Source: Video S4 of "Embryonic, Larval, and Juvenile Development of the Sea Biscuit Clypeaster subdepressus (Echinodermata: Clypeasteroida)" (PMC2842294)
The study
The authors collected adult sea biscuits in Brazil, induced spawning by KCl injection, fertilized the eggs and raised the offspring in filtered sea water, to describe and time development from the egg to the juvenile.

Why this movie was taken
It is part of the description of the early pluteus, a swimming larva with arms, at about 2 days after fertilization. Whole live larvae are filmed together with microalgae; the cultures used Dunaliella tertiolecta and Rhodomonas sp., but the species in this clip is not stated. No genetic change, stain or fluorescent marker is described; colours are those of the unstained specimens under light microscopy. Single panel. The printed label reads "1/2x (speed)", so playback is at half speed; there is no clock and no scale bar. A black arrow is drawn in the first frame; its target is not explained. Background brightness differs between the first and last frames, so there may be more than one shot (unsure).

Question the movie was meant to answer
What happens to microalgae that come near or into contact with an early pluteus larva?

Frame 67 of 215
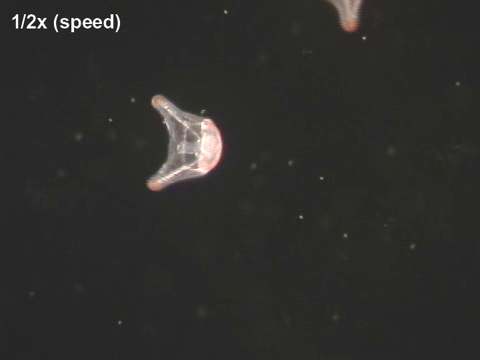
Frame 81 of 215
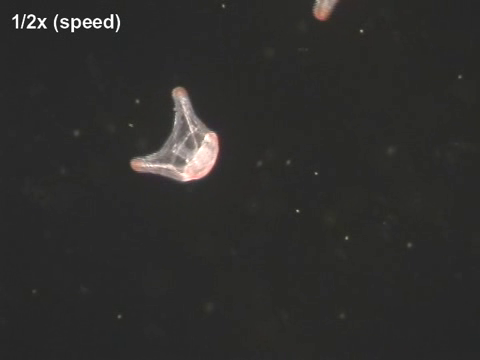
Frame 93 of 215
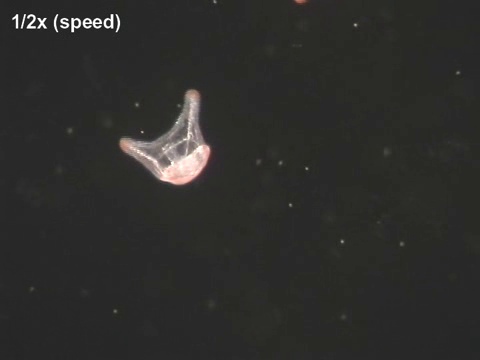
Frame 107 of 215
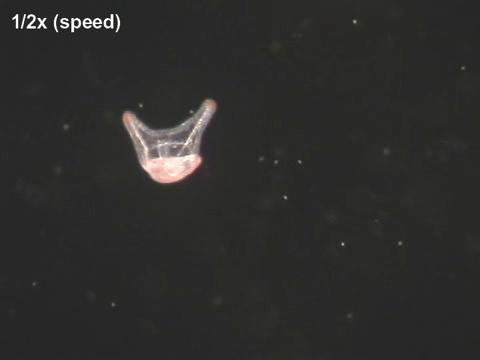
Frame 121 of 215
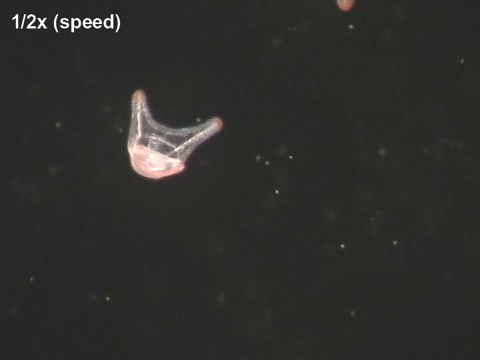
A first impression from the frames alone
The marked alga crosses the first arm inward, against the expected direction of the ciliary feeding current. Frames: the alga meets the outer margin of the first arm near frame 73, passes over or under it, crosses the midline, and emerges outside the second arm by about 141-145. In the lab frame its course is one continuous leftward sweep although the larva turns through more than a right angle. Knowledge: in plutei the band drives water from the mouth side outward, so an outward exit at the second arm is expected but an inward entry at the first arm is upstream. Inference: the alga was probably not in the feeding current at entry. It may have been carried by cilia on the general body surface, passed at a slightly different depth, or swum through. This makes the arrowed event a poor test of capture at the band. It could instead reveal a surface current across one face of the early larva.

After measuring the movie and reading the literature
Alga crosses arm inward and over the larva
In a sea biscuit larva too young to feed, one microalga crosses the outer edge of an arm, passes over the mouth region in the flat image and leaves on the far side of the body; the larva's spinning does not explain it, and the paper already presents this clip as algae carried towards the mouth and turned away.

One alga in one movie does what the first reader described; why it does so cannot be settled here. Depth, the face of the larva, and a bead or killed-cell control are missing.

The larva in Video S4 turns almost in place, a little over one full turn. With each frame rotated and shifted to hold it still, the arrowed alga slides down one flank, meets the outer edge of the arm base at about frame 73, is inside it by 77, crosses the gut line near 111 and comes clear at 141 where the other arm joins the body. The trace is continuous from 65 to 147 except for roughly 85-100, where skeletal rods hide it.

The turning larva could have swept an arm over a still cell. It did not. Two estimates give the alga 1.2-1.3 px/frame across the arm edge and the arm between -0.02 and 0.15; a still alga would have stayed outside.

What drives the alga is less clear. It is faster in the lab over the larva (1-2 px/frame) than after leaving (0.56), which suits transport by larval flow. But of six algae measured both near and far, three were faster near the larva and three slower, several on one or two near samples. The arrowed alga was also already quicker than the far median before arriving. I therefore put carriage by larval flow at about even odds, with a pass over or under the body next.

The claim that the entry ran against the feeding current is untested: too few algae passed that arm margin to measure a current there. Moving cells mouthward against the prevailing current by local ciliary reversal is in any case known for echinoderm larvae (PMC3751302). The reader's caution that this is a poor test of capture at the band is fair.

The paper uses this clip for much the same event: algae captured by the arms, carried towards the mouth and deflected away, possibly by an opposing current. Fig. 8 and Fig. S1 show gut and arms, not algae or flow. The side of entry is not mentioned.

Verdict: a correct observation of the event the movie was published to show, plus a detail of direction resting on one cell. Low interest unless depth-resolved tracking repeats it.

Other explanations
1. Pass over or under the larva in the surrounding three-dimensional flow, no contact or capture (about 30%). For: projection; smooth trace; no stop at the mouth; sharpness slightly lower than when far. Against: slowest relative motion over arm and oral region (0.80 px/frame at f81-105, 2.4-2.7 on approach), which does not fix depth.
2. The alga swims across (about 13%). For: near algae are not consistently faster, and the arrowed alga already moved at 0.84-0.94 before arrival, above the far median of 0.47. Against: it rises to 1.9 over the larva and falls to 0.56 after. No bead or killed-cell control.
3. Rotation artefact (about 2%). Against: checks.
4. Identity swap during the hidden stretch f85-100 (about 5%). Against: continuous trace before and after. For: another alga (B) was unaccounted for from about f67.

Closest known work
PMC2842294 (opened in part), nearest: same event, same movie, read as capture, carriage and deflection; it leaves out entry across the outer edge of the arm and any kinematics. PMC3751302 (opened at passages): states that echinoderm larvae direct cells mouthward against the prevailing current by local ciliary reversals, and shows a nemertean larva rejecting a bead; not a prefeeding pluteus. PMC7017327 (opened at passages): review, single-band larvae collect upstream and starfish larvae change stroke direction; no prefeeding pluteus. PMC6417731 (opened at passages): seastar arms, not relevant. 8 of 10 searches used; the original Strathmann and Hart feeding papers were seen only as citations. Left as new: the side of entry of one alga, with numbers.

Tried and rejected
Larval rotation over a still alga: rejected. Cut or splice: none. Identity swap: unlikely, but f85-100 is hidden. Flow map to test whether inward flow at the outer arm margin is normal: inconclusive, 12 tracks come within 10 px and the arrowed alga supplies nearly all strong vectors at that flank. Near-versus-far speed test: mixed, 3 of 6 faster and 3 of 6 slower near the larva. First automatic track failed from a wrong seed and was replaced. No scale or clock, so speeds are px per file frame.

